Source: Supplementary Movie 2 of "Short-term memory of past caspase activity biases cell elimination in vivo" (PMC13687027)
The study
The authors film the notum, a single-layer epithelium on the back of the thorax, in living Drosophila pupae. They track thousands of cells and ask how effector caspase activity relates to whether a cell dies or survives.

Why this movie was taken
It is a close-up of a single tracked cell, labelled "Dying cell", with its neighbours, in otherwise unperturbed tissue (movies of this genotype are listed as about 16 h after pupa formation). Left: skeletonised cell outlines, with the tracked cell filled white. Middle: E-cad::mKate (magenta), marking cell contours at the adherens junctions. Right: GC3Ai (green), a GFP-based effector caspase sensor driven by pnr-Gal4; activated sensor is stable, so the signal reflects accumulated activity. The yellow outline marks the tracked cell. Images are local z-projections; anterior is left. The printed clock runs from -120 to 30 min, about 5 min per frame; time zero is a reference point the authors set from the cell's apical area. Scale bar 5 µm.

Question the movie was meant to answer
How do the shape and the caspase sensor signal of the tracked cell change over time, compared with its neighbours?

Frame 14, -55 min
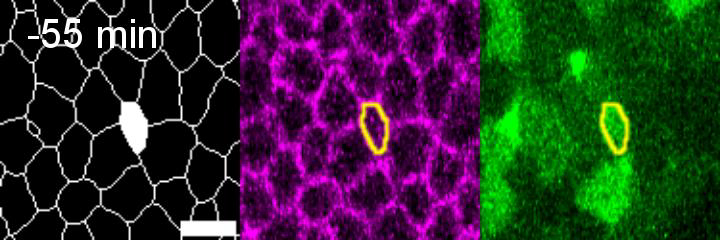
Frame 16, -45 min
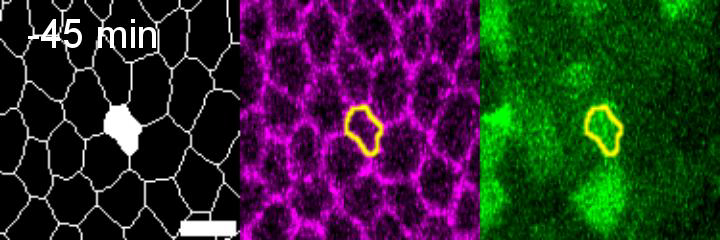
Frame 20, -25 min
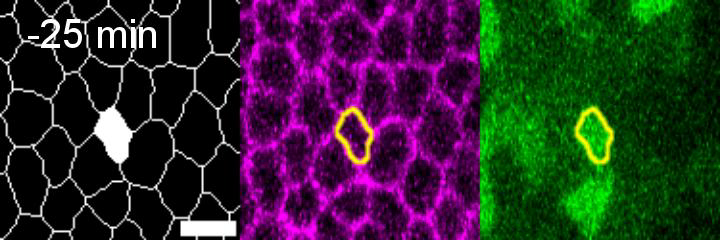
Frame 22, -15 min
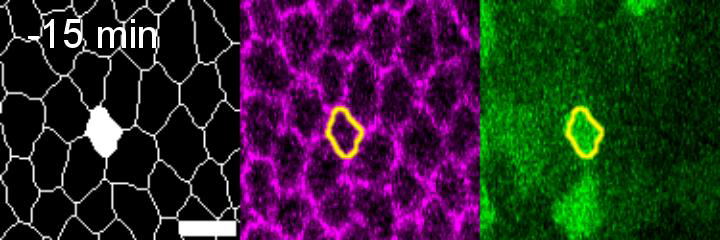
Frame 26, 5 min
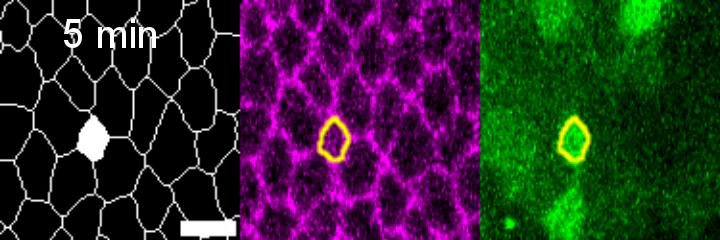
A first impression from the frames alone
Caspase signal builds in two phases around a long plateau, and only the second rise runs straight into constriction. Seen: GC3Ai reaches about twice the level of the touching survivors by -55 min. It holds there until about -15 min while the apex stays open, then climbs again from -10 min, just before the apex starts to close at 0 min. Established: activated GC3Ai is stable, so a plateau suggests little net new cleavage and a second climb suggests fresh activity. Inference: the cell may pass through a self-limited, sublethal phase (IAPs, proteasome turnover, ERK input) and then a separate trigger. The rate or renewal of activation could then decide fate rather than the accumulated dose. The second climb precedes the loss of area, so crowding of the sensor cannot explain its start.

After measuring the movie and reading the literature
Caspase signal slows briefly before cell death
In one dying fly skin cell the death-enzyme signal rose for two hours with a possible brief slowing, but neither a real pause nor a separate second rise before shrinking can be told reliably from noise, and the paper already plots clearer cases.

The tests that would establish two phases cannot be run here: there is no co-expressed reference fluorophore, no 3D sum and no second high-magnification dying cell. The tests that could be run on this one cell mostly do not support it.

What is seen: the tracked cell accumulates activated caspase sensor for two hours, reaching 1.95 times its touching neighbours by -55 min. The raw mean is then nearly flat to -15 min (54, then 7 units per hour) and reads 187, 191 and 200 at -10, -5 and 0 min, before the apex loses area. The first reader's description of the raw curve is therefore fair.

What speaks against it: up to time zero a straight line is preferred. The flat stretch has P 0.06 once the choice of window is allowed for, although a real plateau would have been found with power 0.93. Extrapolating the whole ramp, the last three points before constriction show no excess in raw mean or neighbour ratios (P 0.25 to 0.49); they are above trend only from the plateau alone, and not in every measure. The apex re-widens during the flat stretch, and signal times area rises as steadily as before (31, then 38 per hour). Against three survivors followed throughout, the slope halves but remains positive. The same cell, found in Movie 1, has a stable tissue background, so bleaching is unlikely.

I favour low, fluctuating sublethal activity that eased and then merged into the increase around onset. A stop, a self-limiting brake and a second trigger are untested. One touching neighbour is lost by -65 min, and the source links ERK pulses near extruding cells to caspase reversal; a single coincidence without an ERK readout is only a lead.

The idea is already in the source. By my reading about 4 of 8 randomly chosen dying cells in Fig. S2B, most clearly #704, show early activity, a pause and a terminal rise, and about 2 of 8 one ramp. Fig. S4 shows repeated bouts in #1982. The text reports that accumulated sensor predicts death poorly and its derivative better, that past exposure primes cells, and that two pulses kill more than the second alone. Fig. 1C, linked to this movie, could not be viewed. Rate thresholds were described in cultured cells (PMC4461398), and with the same sensor rate was only weakly predictive (PMC9942801). Nothing firm is left as new.

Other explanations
1. One steady ramp plus noise, then an increase around onset (about 30%). For: straight line preferred to 0 min; no excess over the full ramp; signal x area equally steep before and during the plateau; mean diluted as the apex re-widens. Against: persistent-survivor slope halves; a projected apical slice times area is not total sensor.
2. Two discrete activation bouts separated by self-limitation, the first reader's view (about 10%). For: Fig. S2B #704 and #2176 show separated bouts in other cells. Against: in this cell the signal still rises against persistent survivors (0.21±0.09/h), and the late rise is not separable from the ramp.
3. Neighbour-evoked brake: 1 touching cell shrinks 1321 to 110 px as its GC3Ai rises 106 to 215, and is lost by -65 min. The source links ERK pulses near extruding cells to reversed caspase activity, with about 15 min lag. One coincidence, no ERK readout; it is a possible cause for rival 2 or the best explanation, not an exclusive alternative.
4. Bleaching, focus or overlap (about 5%). Movie 1 field median stays 46-51. Debris overlap cannot be excluded at -75 to -55 min, though the upper half, away from it, also rises (98 to 176). GC3Ai has no same-driver reference here.

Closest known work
Nearest: PMC13687027 (source; opened). Same movie and sensor; plots pauses and repeated bouts in other dying cells (Fig. S2B, S4C), reports rate over dose, and priming. Left as new: only a verbal description of a possible slowing in one cell, which the tests do not establish.
PMC9942801 (opened): HeLa GC3AI with direct caspase-3 activation; rate predicted fate better than peak but only 16-24%; the same total delivered slowly was survivable. Cultured cells; no two-phase claim in passages read.
PMC4461398 (opened, abstract passage only): threshold in rate and timing of initiator caspase activation separates death from survival.
PMC9233712 (opened): notum extrusion; caspase activation precedes it, microtubule loss accompanies onset; no two-phase caspase claim in passages read.
The group's 2021 ERK-feedback paper (ref 40) was not found; known only through the source.

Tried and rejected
My earlier draft called a pre-constriction acceleration shown; a check does not support that and it is withdrawn. Piecewise fits with 0-2 knots on eight signal definitions: including frames to +20 min, one knot near onset (-5 to +5 min) wins for most definitions, so the clear increase falls around onset, where area loss and saturation begin to confound it. Simulated null, scan and power. Authors' 15-point smoothing: raw derivative near zero only around -35 to -25 min, while that of signal x area stays positive there. Movie 1 as a second measurement: about 3 px per cell, saturating, noisy colour map, not used for rates. Population test in Movie 1 not attempted: cells too small and tracking colours blurred. Ratiometric and 3D tests cannot be run on these files.

